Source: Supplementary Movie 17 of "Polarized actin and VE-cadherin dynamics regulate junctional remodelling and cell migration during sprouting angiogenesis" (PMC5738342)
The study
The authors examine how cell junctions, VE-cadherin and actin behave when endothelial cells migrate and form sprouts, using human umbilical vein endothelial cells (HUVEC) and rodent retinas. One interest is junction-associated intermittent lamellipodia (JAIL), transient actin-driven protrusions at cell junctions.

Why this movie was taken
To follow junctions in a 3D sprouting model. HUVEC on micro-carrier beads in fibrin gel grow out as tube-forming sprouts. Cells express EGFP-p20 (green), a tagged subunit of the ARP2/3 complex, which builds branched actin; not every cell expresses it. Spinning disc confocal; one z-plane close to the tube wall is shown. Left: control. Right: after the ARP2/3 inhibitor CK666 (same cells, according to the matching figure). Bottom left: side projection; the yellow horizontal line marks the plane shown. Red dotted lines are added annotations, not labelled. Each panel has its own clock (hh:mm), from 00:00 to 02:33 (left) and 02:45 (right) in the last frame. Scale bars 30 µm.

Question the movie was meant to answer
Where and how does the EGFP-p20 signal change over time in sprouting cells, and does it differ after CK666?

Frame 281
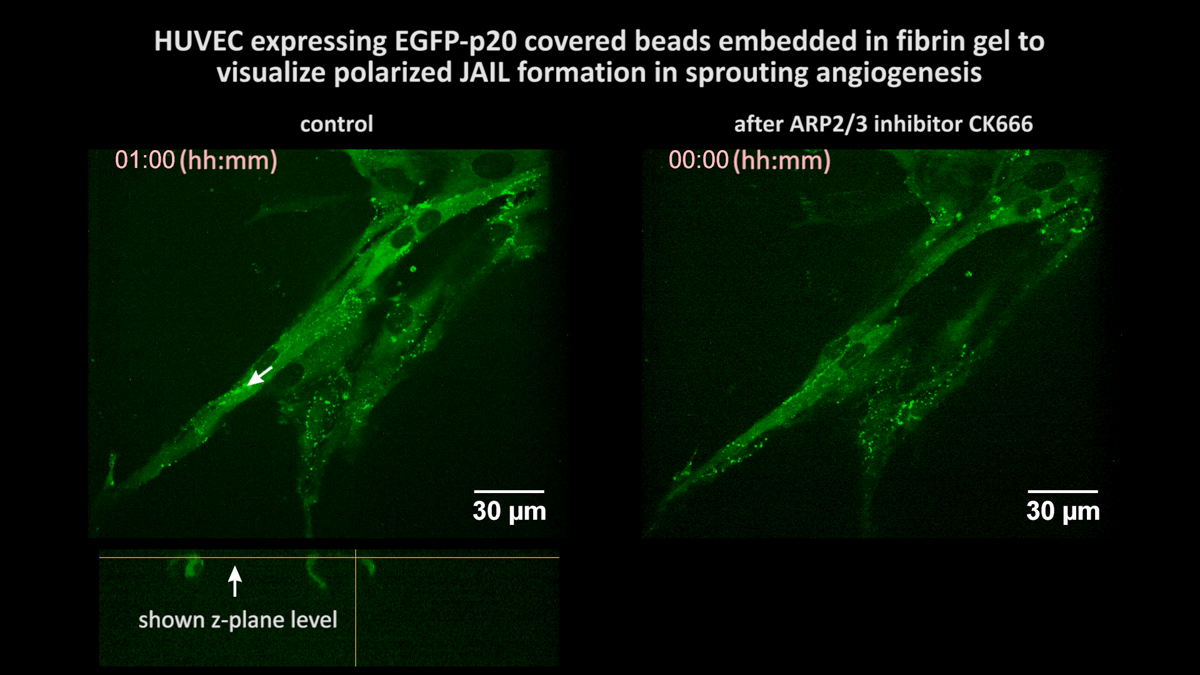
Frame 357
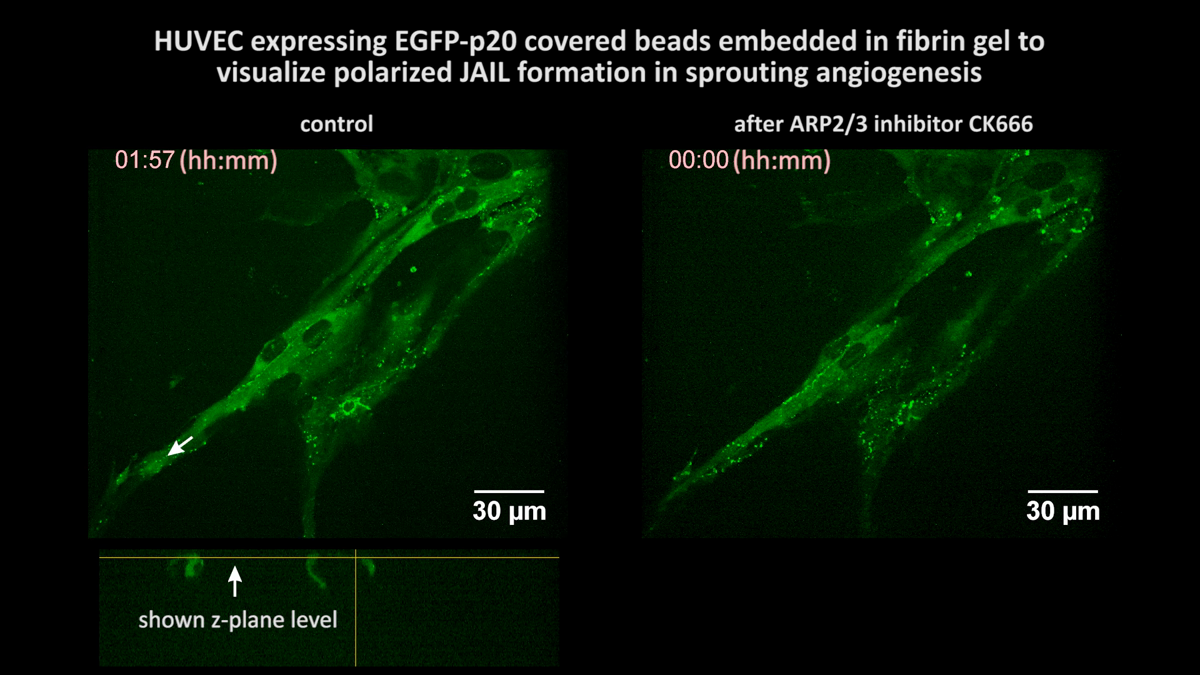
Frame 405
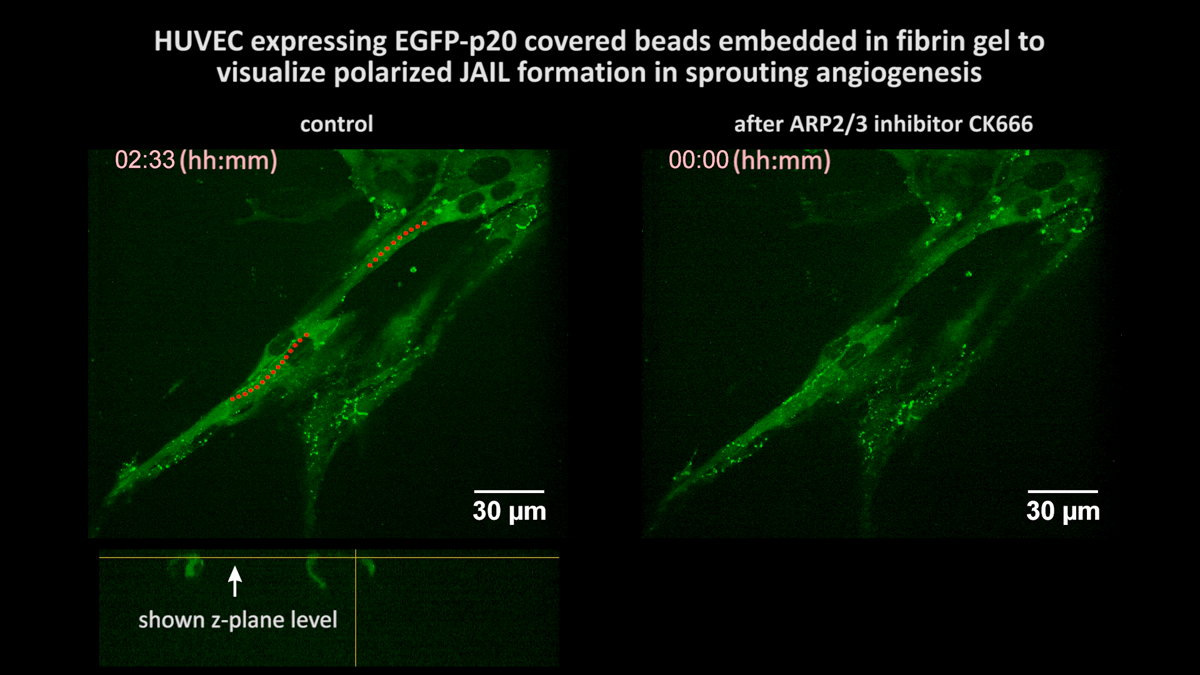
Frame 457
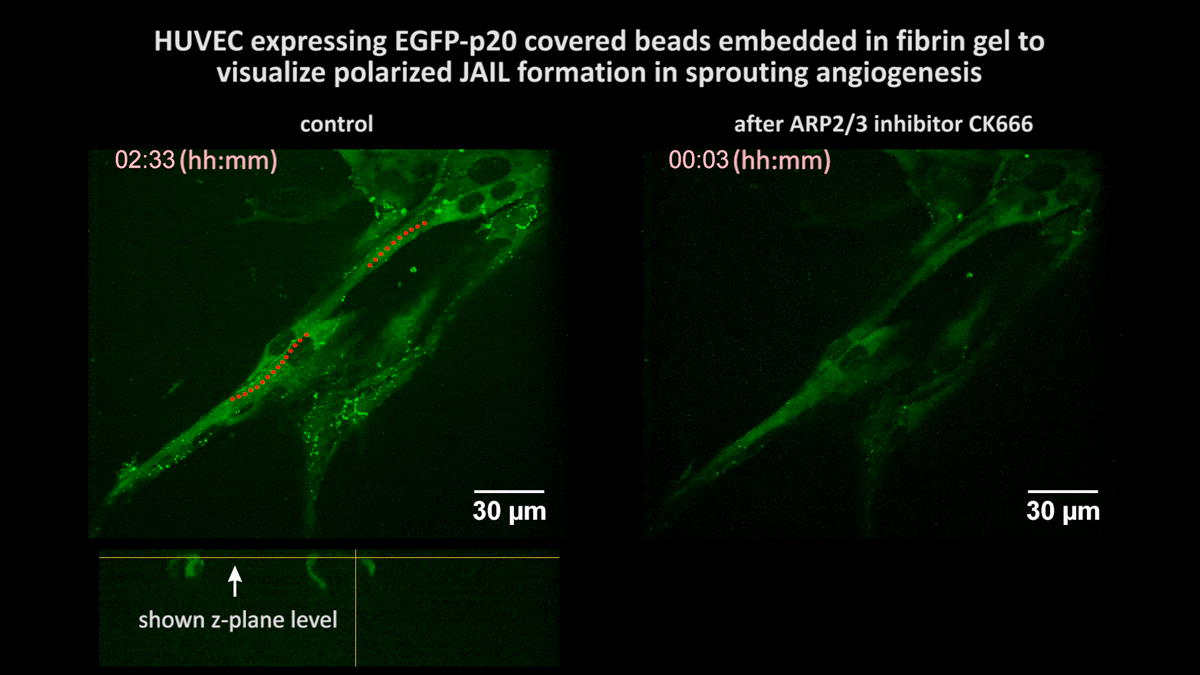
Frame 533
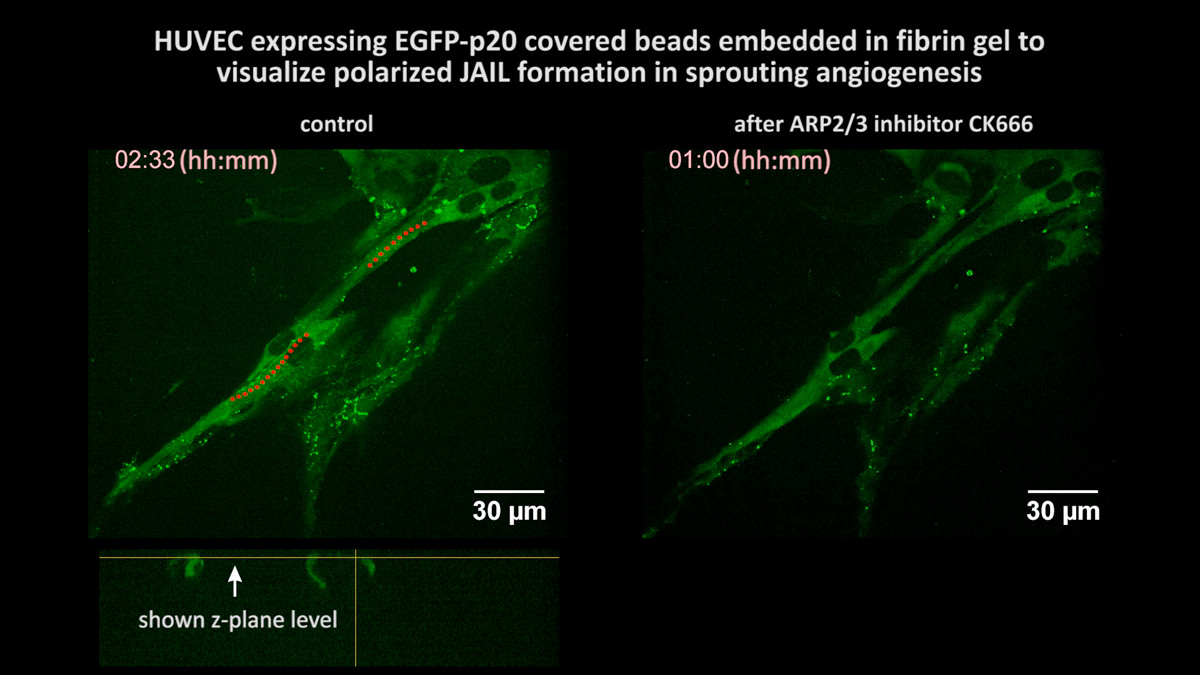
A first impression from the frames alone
An ARP2/3 ring and branched cluster assembles at a sprout fork and is the structure lost most strongly at the first CK666 time point. Seen: scattered p20 puncta at the fork line up from about 01:25, form a ring by about 01:57 to 02:03, and loosen into a branched cluster by 02:33. This cluster is present at CK666 00:00 and mostly gone at 00:03, while spots along the distal process are only dimmed. Known: ARP2/3-rich rings in endothelial cells include podosome rosettes, which degrade matrix and have been linked to vessel branching; endosomes and actin-coated vesicles can also carry ARP2/3. Inference: a rosette-like invasive structure marking a branch point is an alternative to the endosome cluster in the notes, and its selective loss would fit dependence on active branching. The simultaneous drop in background at 00:03 means focus or exposure could exaggerate the loss.

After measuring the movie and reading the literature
Ring of branched-actin machinery at a sprout fork
In one blood-vessel sprout grown in a gel, a protein that helps build branched actin gathered over about an hour into branched lines and, briefly, a ring 5-6 micrometres wide at a fork, and this was mostly gone after a drug that blocks branched actin, but the movie cannot show what the ring is or that the drug caused its loss.

The tests that would name this structure cannot be run here: there is no F-actin, cortactin, Tks5, VE-cadherin, endosome or matrix marker, no full time-lapse stack, and no vehicle movie of this sprout. The test of selective loss at the first CK666 step was run and came out against the claim.

What is seen is one ring, at one fork, in one sprout. In 4 of 52 control time points (01:54-02:03) EGFP-p20 outlines a closed ring 5-6 µm across at a fixed place. Three of these four score well above any other place in the control panel with a closed-ring detector; the fourth is only slightly above. The structured signal there is 2.6 times higher in the last third of the control series than in the first, while the spots to its left stay flat. Local background brightness rises too, so movement into the plane may add to this. Branching lines appear from about 01:33, close briefly, then open into an arc and a hook at the cell edge.

After CK666, the first frame dims everywhere. The cluster keeps 13% of its structured signal, the adjacent spots 8%. By 00:12 the right and main strands are back at 88-102%, but the cluster and the adjacent spots are at about 25%. Later the adjacent region recovers to 45-73% and the cluster does not, while cytoplasm at the cluster falls to 36-42%. So a lasting loss is seen; whether the drug, a focus shift or cell retraction caused it is untested.

I favour a slow contact or edge structure of the JAIL type (40%) over a podosome rosette (25%) or endosomal membranes (20%). Movie 12 shows p20 rings of similar order at a leading edge. The hook at the cell edge and the later parting of the strands suggest a contact. Persistence does not settle it: the fork pattern correlates 0.51 after 12 min, a pole area on the main strand 0.38, and the neighbouring spots 0.57. The ring size fits published endothelial rosettes, but its hour-long life is below the usual range in fibroblasts.

None of the five other movies opened repeats it, and only two are sprouts. Fig. 9c shows this sprout but not the fork event, and the paper reports only the general CK666 effect. What remains new is a single live example of a known kind of structure.

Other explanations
Podosome rosette or belt, about 25%. For: diameter within the 5-10 µm published for endothelial rosettes (PMC6382826); whole structure lasts about an hour, compatible with rosettes in Src-transformed fibroblasts (median 204 min, quartiles 87-387; PMC5765046). Against: closed ring only 9-12 min; the whole structure's hour is below that lower quartile; continuous lines and a hook, not separate 0.5-1 µm dots (0.43 µm per pixel limits this); persistence does not separate it from the pole area. Untested: F-actin, cortactin, Tks5, matrix loss.
Endosomal or tubular membranes, about 20%. For: spots beside it are vesicle-like and more persistent (0.57 at 12 min, 0.54 at 24 min) and fell with it at first; WASH recruits ARP2/3 to endosomes (PMC3380866, abstract only). Against: a 5-6 µm ring is very large for an endosome. Untested: no endosome marker.
Other (sealing of a gap, membrane fold), about 15%. Against an open gap: interior equals cytoplasm in this plane.
For the loss itself: focus, exposure or cell movement. They explain much of 00:03 (slope 0.67) and possibly the late phase (cluster cytoplasm 36-42%). Between 00:06 and 00:12 cytoplasm is 77-79% but the cluster only 26-27%, so dimming alone is not enough; a local shift out of the plane is not excluded.

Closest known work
Nearest: PMC6382826 (opened by passages): endothelial podosome rosettes, 5-10 µm, linked to matrix degradation and sprouting. Same size class; differs in that rosettes were identified by actin and cortactin in fixed cells.
PMC5738342 (source, opened by passages): same movie; p20 JAIL and their block by CK666; no fork ring described.
PMC5765046 (opened by passages): live podosome rosettes in Src-transformed fibroblasts, median life 204 min; different cell type, longer life.
PMC7815704 (opened by passages): JAIL review, 1-5 µm transient protrusions.
PMC6119192 (abstract only): junction-based lamellipodia in vivo.
PMC3380866 (abstract only): WASH and ARP2/3 on endosomes.
Seano 2014 was seen only as a citation in PMC6382826; PMC3639391 was not in the open collection.
Left as new: one live example of an ARP2/3-subunit ring assembling at a 3D sprout fork, identity unknown.

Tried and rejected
Cluster lost most strongly at CK666 00:03: rejected, left fork spots fell further (8% against 13%). Lasting loss of the whole fork, stated in my first version: rejected, the left fork region returns to 45-73% from 00:36. Persistence as evidence against a JAIL, stated in my first version: weakened, the pole area in the same movie is persistent too and Movie 12 is not a matched comparison. Chance alignment of dots: disfavoured by the detector. Open hole: disfavoured by interior signal. Saturation: no pixel at 250 or above in the two CK666 frames checked, 453 and 457. Global lateral drift at the switch: 1-2 px. Failed runs: ring scan in a check was swamped by scale-bar text; a check printed nothing; a check region boxes missed the left spots. Not run: detector on the CK666 panel or other movies; scale-matched persistence for Movie 12.

